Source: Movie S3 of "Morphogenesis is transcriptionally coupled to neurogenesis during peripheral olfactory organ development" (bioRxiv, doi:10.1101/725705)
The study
The authors film the forming olfactory organ in living zebrafish embryos and follow single early olfactory neurons (EON) and their progenitors, comparing control embryos with mutants to test which genes influence their movements.

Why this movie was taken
It shows the single-cell tracking method, apparently in a control embryo. Green is GFP from the Tg(-8.4neurog1:gfp) transgene, used as a short-term label for EON; not every green area need be olfactory. Magenta is H2B-RFP, marking nuclei, from injected mRNA. Confocal stacks of the anterior neural plate and flanking ectoderm were taken every 7 min from 12 to 27 hours post-fertilisation. Six parts in sequence: both channels; tracked anterior, middle and posterior EON in turn; all tracks together; a still of the tracks. Spheres mark tracked cells, lines their paths. The clock (h:min:s) starts at 0:00:00, reads 14:49:60 at the end and may restart between parts. Scale bar 40 µm.

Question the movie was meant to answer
How do individual EON from the anterior, middle and posterior thirds of the labelled population move during this period, and do their paths differ?

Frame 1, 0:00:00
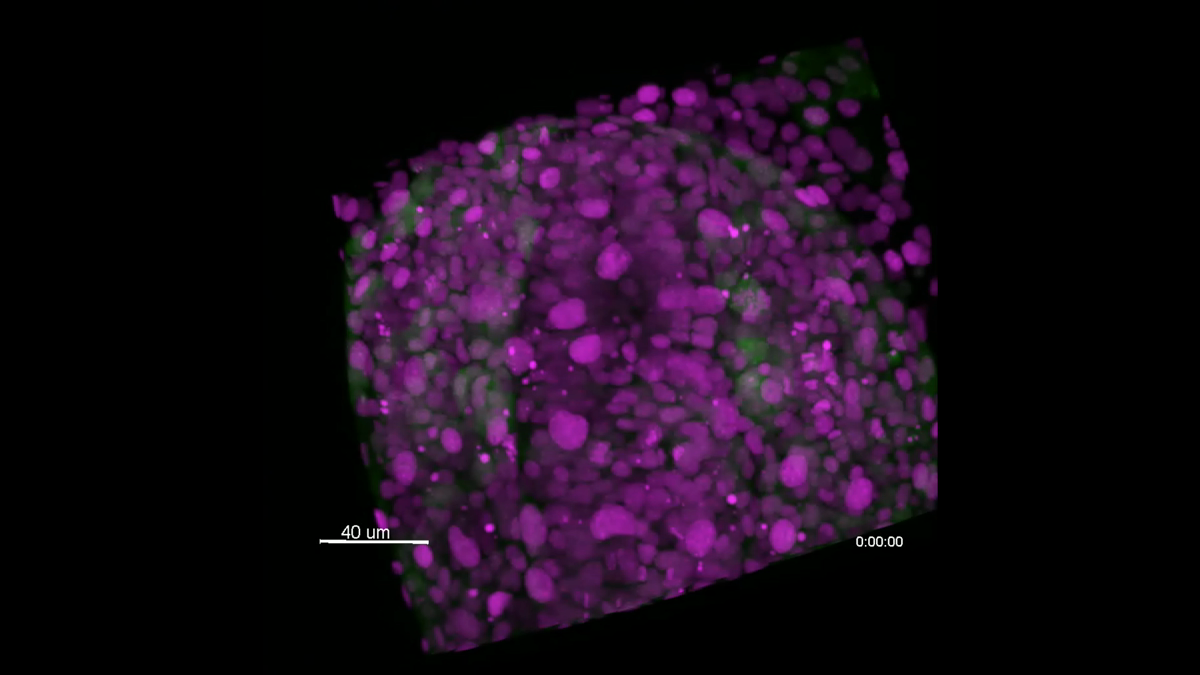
The olfactory organ is about to assemble from ectoderm bordering the anterior neural plate, where progenitors switch on the proneural factor Neurog1 and become early olfactory neurons (EON). Earlier work in zebrafish shows that these cells begin as elongated bilateral domains and converge into two compact placodes, with anterior and posterior cells moving toward each other. Cxcl12–Cxcr4 chemokine signalling helps guide this movement, and pushing or pulling by neighbouring tissues may contribute. Following single cells can show whether each third of the population takes its own route to a shared destination.

At the start, about 12 hpf, the organ has not yet condensed. The neurog1 reporter is faint and patchy, mainly in the tissue flanking the midline on both sides and along the curved anterior margin, while the central neural plate shows almost none. This fits recent onset of transcription, since GFP needs time to accumulate and mature. Some of these cells may be other neurog1 lineages, such as neural plate or trigeminal precursors, so only later position can identify EON.

H2B-RFP marks densely packed nuclei throughout. The scattered, much larger nuclei probably belong to the flat enveloping layer covering the embryo, and the small bright bodies could be condensed chromatin or fragments of dying cells. Movement cannot yet be judged.

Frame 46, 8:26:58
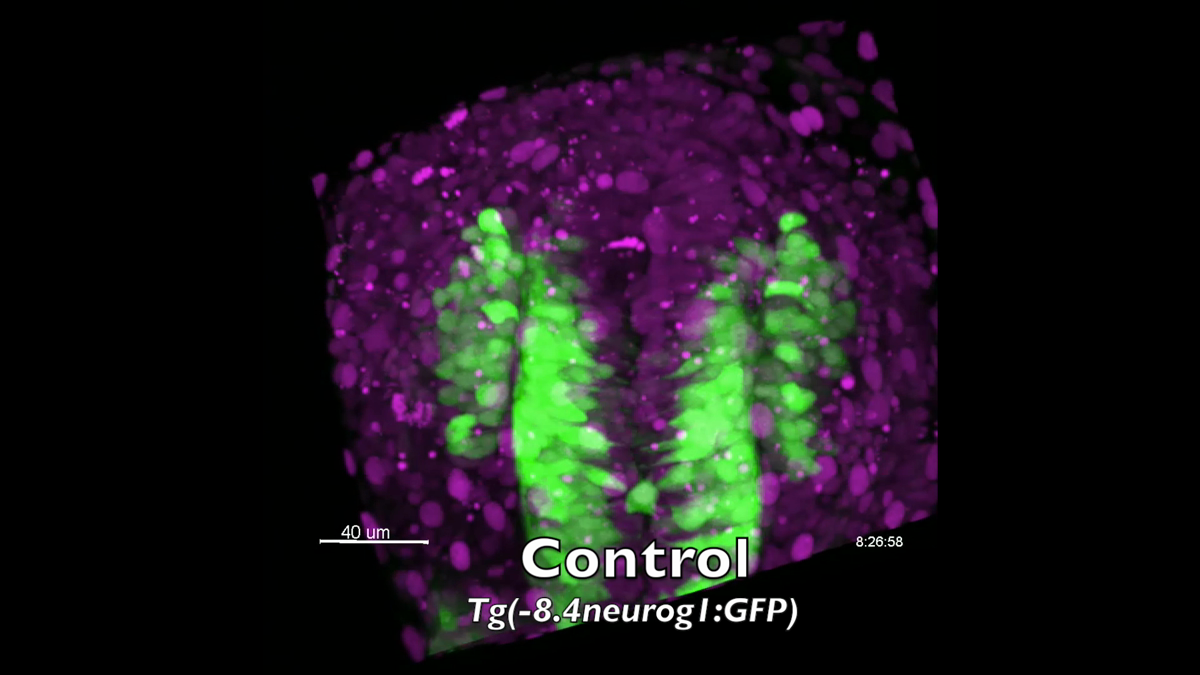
By about 20.5 hpf, two neurog1-expressing populations have emerged on each side, and only the lateral one is probably the forming olfactory organ. The reporter brightened there first, in a narrow strip of ectoderm, which then became a broader cluster of rounded, tightly packed cells. This fits EON accumulating GFP and assembling into a placode. The cluster now measures about 90–98 µm front to back, roughly a tenth less than at mid-interval. All of the shortening comes from the front, where the tip has withdrawn about 14–18 µm; the rear has also drifted backward, so convergence from behind is not evident in the cluster's outline.

Faintly by 2 h and clearly by 3 h, cells beside the midline also switched on the reporter, and they now outshine the placode. Their processes taper toward the midline and their outer edge is sharp and dark, as expected of telencephalic neuroepithelium bounded by a basal surface. They are probably brain progenitors and neurons, so brightness alone cannot identify EON. Single-cell tracks are needed to separate migration from new expression and tissue drift.

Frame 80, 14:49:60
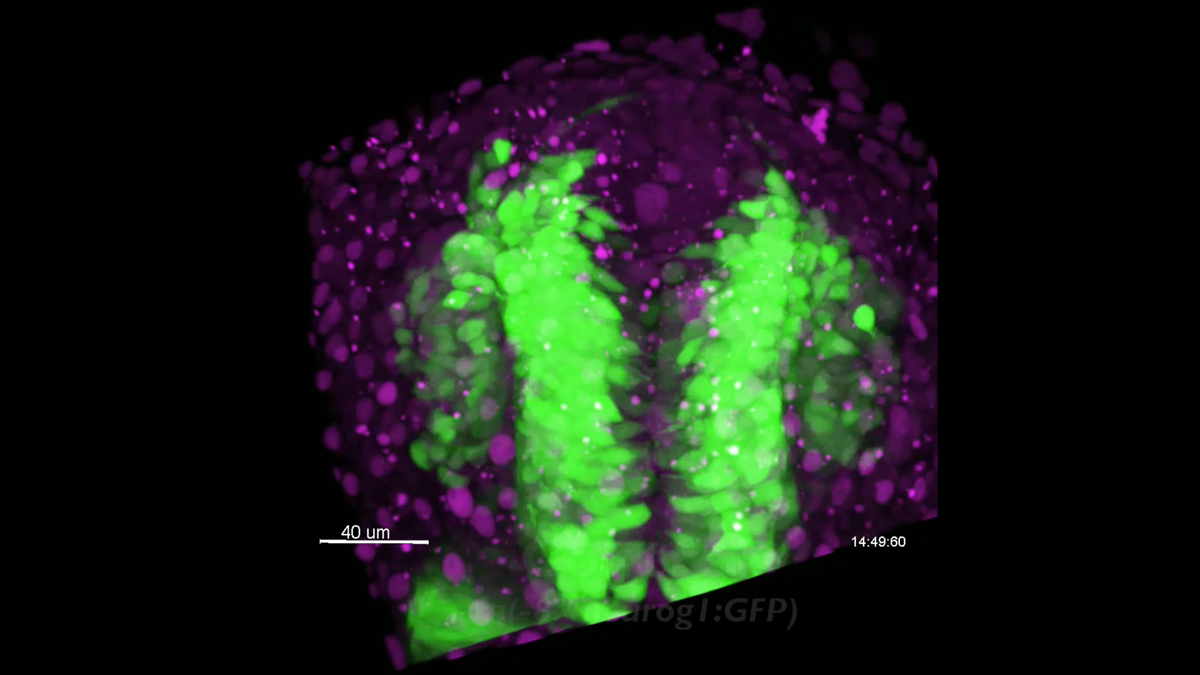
By about 27 hpf, each placode has become a broader, rounder cluster with little further shortening. It still spans about 85–93 µm front to back but has widened to roughly 40 µm, so this interval is mainly one of widening. Its reporter remains patchy and dimmer than the brain's, perhaps because its cells differ in when they entered or left the Neurog1 state.

Meanwhile the probable telencephalic bands thicken and reach farther forward, and their outer edges shift laterally, most clearly on one side. The growing brain may therefore push the adjoining placode outward, so tracks will mix active migration with tissue displacement. A pale reporter-positive cell rounds up at the midline for about half an hour near 11.5 h, as expected of a progenitor in mitosis at the apical surface, though no division is resolved. A brighter midline cell stays there for about two hours, changing shape, before rejoining one band by 10.7 h, so it is probably not simply dividing.

Late on, faint thin processes arch toward the midline ahead of the bands, probably early commissural axons, although their cell bodies cannot be traced. Anteriorly, brain and placode signals now overlap, making identity uncertain there.

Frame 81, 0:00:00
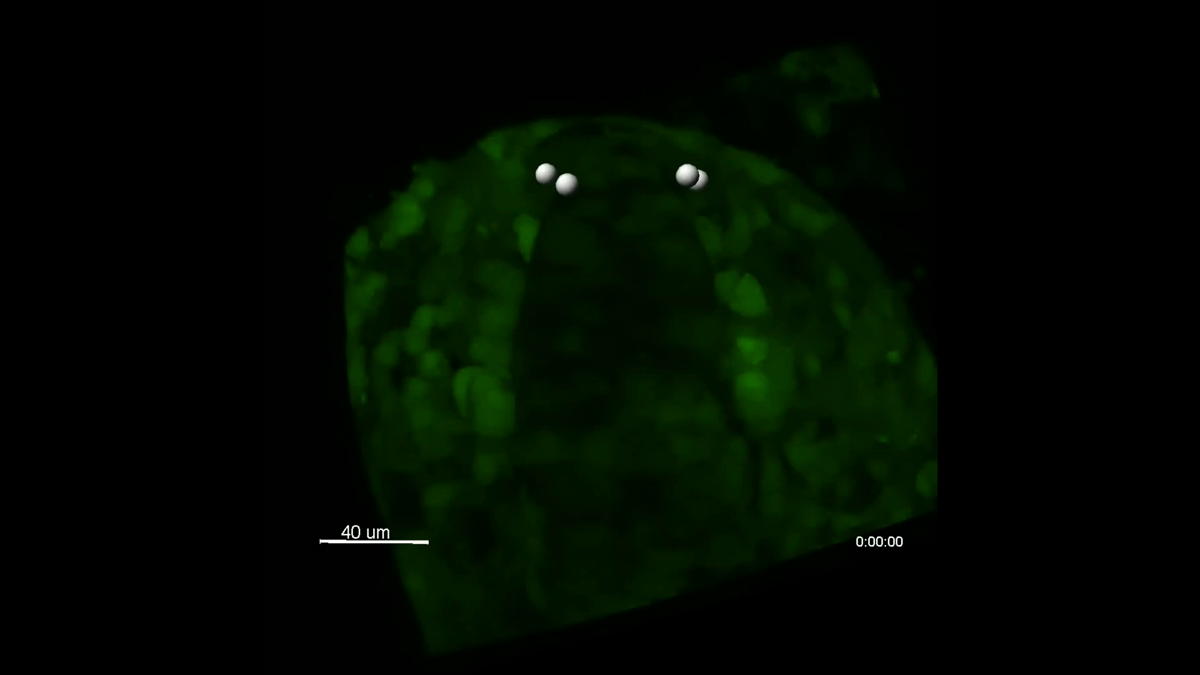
The movie returns to about 12 hpf, so the fall in reporter is a restart, not loss of neurog1 expression. The four tracked anterior cells, two on each side, begin near the front of the neural plate, only about 25 µm from the midline. They lie ahead of and medial to the brighter flanking patches, where GFP barely exceeds background. They are probably progenitors or newly specified EON that have not yet accumulated GFP, perhaps identified by tracing later, brighter cells backward.

By the end of the first pass, the placodes were centred roughly 70 µm from the midline and farther back. If these cells join them, they should travel outward and backward, though tissue growth and embryo drift could contribute. No path has formed yet.

The visible cluster can therefore miss dim cells lying ahead of it, so its modest shortening in the first pass probably understates the convergence.

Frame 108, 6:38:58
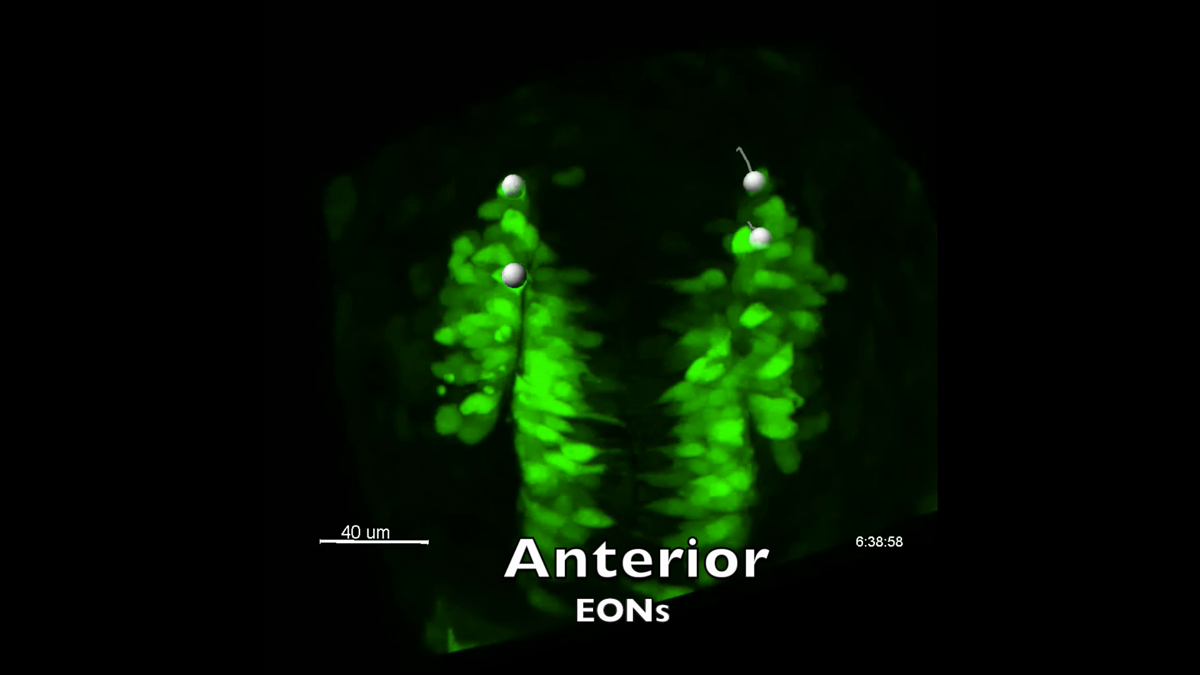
The anterior EON are moving outward and backward into the placodes, but neighbouring cells join at different times. The two tracked pairs separate from about 50 to 90 µm across the midline, fairly symmetrically. All four first shift sideways together with the surrounding nuclei, which swing by about 12 µm and return within 1.5 h, so that early step is mostly embryo drift.

One left cell reaches the reporter-positive placode by about 2 h and ends some 33 µm farther back. Its former neighbour and the front right cell first shift forward, then retreat after 4–5 h, ending near their starting level. On the right, both cells move back about 16 µm between 5 and 6.6 h while the placode's rear barely shifts. Nuclei around the tracked cells flow forward by about 11–18 µm over the whole interval, so the retreat runs against the tissue's net drift.

GFP now surrounds the tracked cells, consistent with reporter accumulating as they join. Chemokine-guided migration could drive the backward movement, while forebrain widening may contribute to the outward part. Convergence from the anterior side is evident in single cells.

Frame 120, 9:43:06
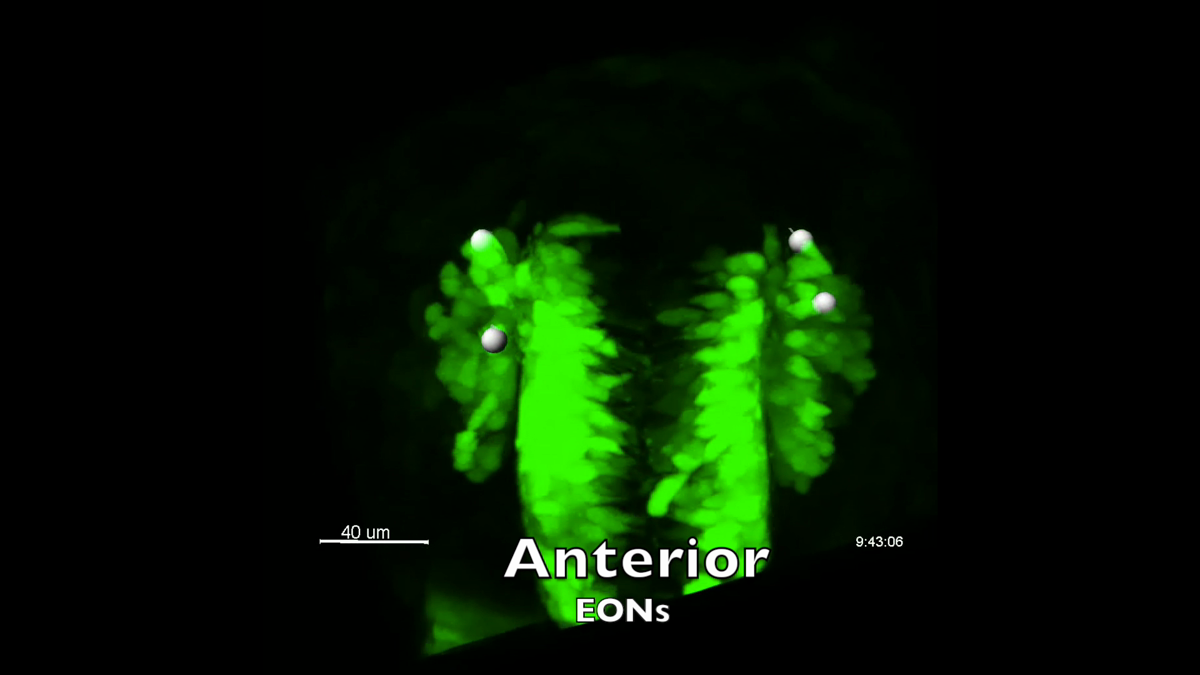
All four tracked anterior EON now move outward and backward together, and the placode begins to compact. Each cell retreats about 20–24 µm at a fairly steady 7 µm/h, and the pairs end about 120 µm apart across the midline. The placode's rear also shifts back, by roughly 14 µm on the left and 7 µm on the right, so part of the retreat is shared tissue movement. Even so, the distance from the tracked cells to the rear shrinks by about 6–17 µm, consistent with convergence.

Neighbours keep nearly the same spacing, suggesting cohesive movement, perhaps chemokine-guided. The probable telencephalic bands extend forward as the placode retreats, so the tissues slide past each other. The brain's outer edge hardly moves on the left and about 6 µm on the right, less than the 7–24 µm outward movement of the EON, so brain pushing alone is unlikely.

A bright midline cell persists for about two hours, changing between rounded and elongated shapes, which makes simple mitotic rounding unlikely for this cell.

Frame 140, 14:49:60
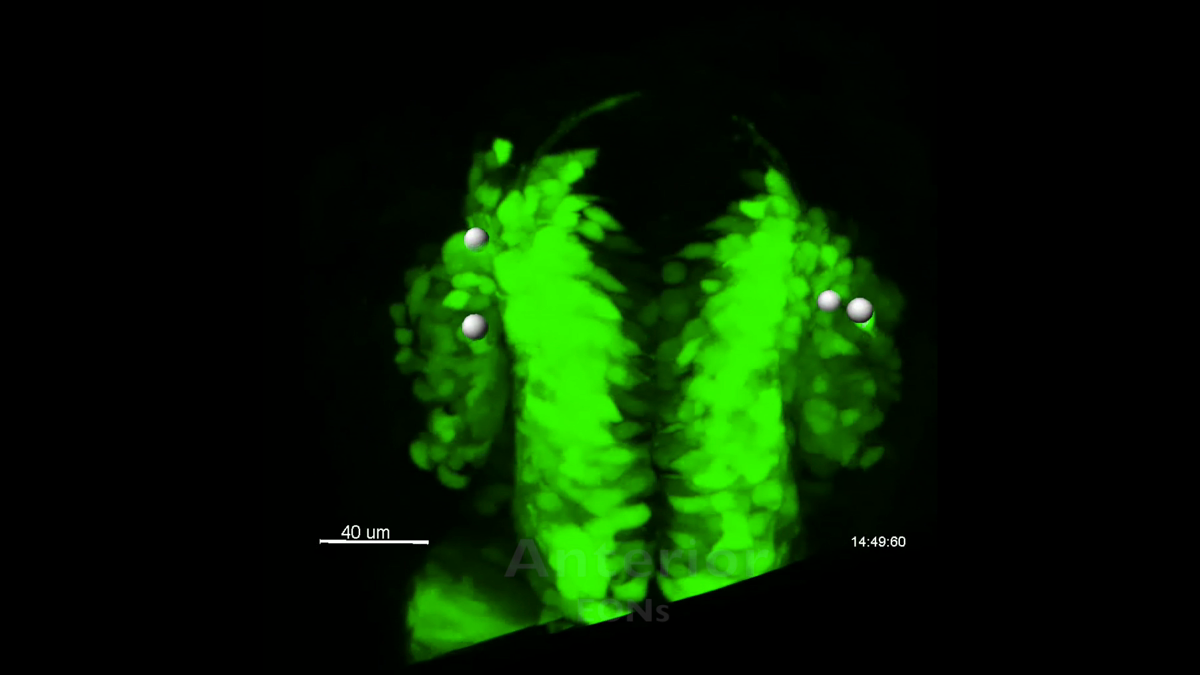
Anterior EON now mostly settle in the placodes, but one right cell keeps migrating independently. The former front right cell travels about 22 µm backward in the first 2.5 hours, closing in on its neighbour from the front and outer side. Near 11.75 h it sends a tapered process about 19 µm ahead of its nucleus, backward and outward, as expected of a migrating neuron. It then slows, draws level with its neighbour only at about 13.8 h, and ends 2–3 µm behind it, having moved about 21 µm outward. The neighbour stays within about 4 µm of its starting position, so embryo drift or whole-tissue flow cannot explain the approach. Active migration or cell intercalation probably does, although a projected view cannot show whether they are in contact. The cohesive movement of the previous hours has ended on this side.

On the left, the front cell barely moves and the rear one shifts 7 µm outward and slightly forward, as expected of cells that have arrived. The right brain edge moves about 7 µm outward while that stationary neighbour hardly moves, further weakening simple pushing.

Reporter-positive cells appear ahead of the left tracked pair. They could be later-arriving EON or brain cells. Fine, axon-like processes now arch from the front of the bands toward the midline.

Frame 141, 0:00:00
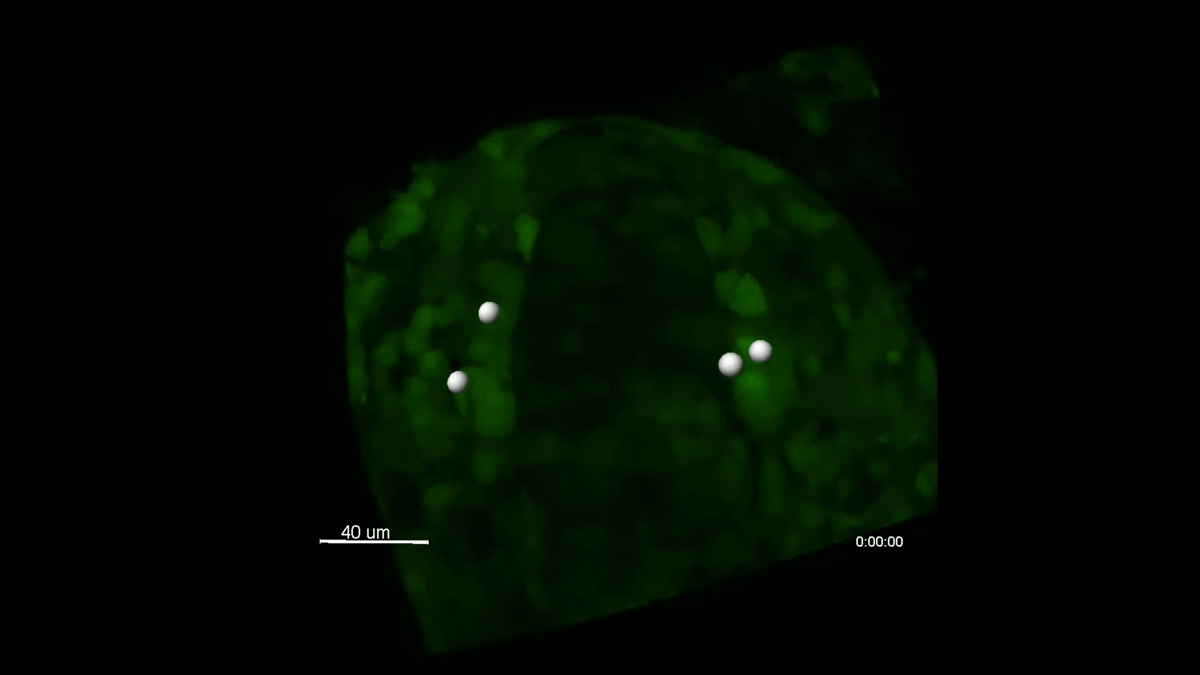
The movie returns to about 12 hpf, before the placodes assemble, and now follows four EON that are, by the stated order, from the middle third. These cells start alongside the neural plate, just outside its nearly reporter-free centre. The two pairs are about 100 µm apart across the midline, twice the starting separation of the anterior cells, and sit farther back. Weak GFP patches lie next to them, most clearly beside the right pair, consistent with recent neurog1 activation in this flanking strip, although the track markers hide the cells' own signal.

All four already lie within the front-to-back range that the placodes occupy at about 27 hpf, but roughly 20 µm nearer the midline than the placode centres. If they join the placodes, they should need little net travel along the body axis and mainly outward displacement. This would make them a useful comparison: outward movement shared with the anterior cells could reflect common tissue flow or brain widening, whereas strong backward movement would be specific to the anterior cells. No path has formed yet.

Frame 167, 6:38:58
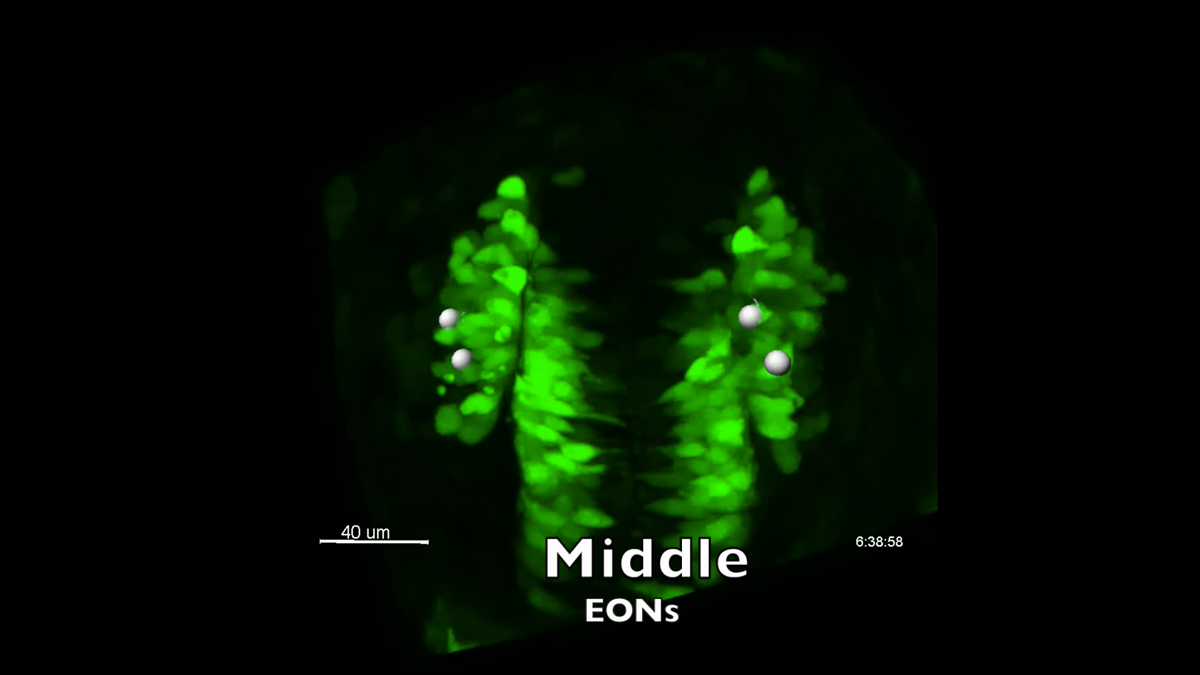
The middle EON are joining the placodes with little net travel along the body axis, largely as predicted. Within each pair one cell ends about 14–17 µm farther out while its neighbour shifts 2–4 µm inward, so the pairs separate only from about 100 to 113 µm across the midline, far less than the anterior cells. In the first hour all four shift forward 7–21 µm while the nuclei around them also advance about 9–12 µm, so much of that is shared tissue flow.

Later paths differ between neighbours. After 4 h the front cell on each side retreats about 10 µm, as the anterior EON do, while the rear right cell holds its level. This fits convergence extending into the middle third, so backward movement is not unique to anterior cells. The inward cells argue against uniform outward pushing by the brain.

In the rear left placode a bright GFP-positive cell breaks into small round bodies between about 5.6 and 6 h, mostly gone by 7 h, as expected of a dying EON. Just behind it, paired chromatin bars in dim GFP-positive cells at about 5 h suggest a division. Earlier work found both: EON divide during assembly and a few die, but neither is needed for placode shape (PMC5561127).

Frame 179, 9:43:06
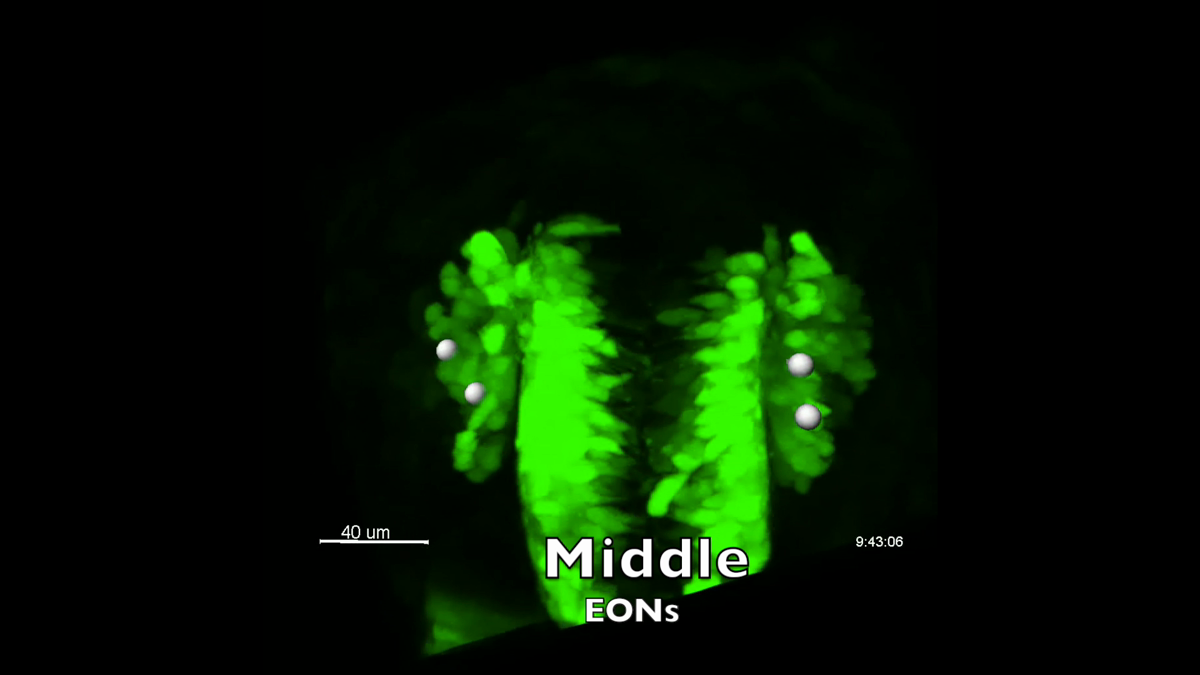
All four middle EON now move backward, so my picture of little travel along the body axis holds only for the earlier phase. The left cells retreat about 12 µm, mostly before 8.2 h, while the placode's rear shifts about 14 µm. Shared tissue movement could therefore explain their retreat. The right cells retreat 18–20 µm against only about 7 µm at the rear, so they do converge on it.

On the left, anterior EON travelled nearly twice as far back over the same hours, so they close in on slower middle cells. This graded movement would compact the placode, whose front end withdraws further than its rear.

Outward movement is also uneven. The right cells move out 11–19 µm while the brain edge beside them shifts about 6 µm; on the left, one cell holds its lateral position and the other moves about 5 µm inward. Uniform brain pushing cannot explain this. In earlier work outward movement was largely passive, probably because cells converging from both ends squeeze the centre sideways (PMC5561127). That would fit the right side, but this movie does not report force.

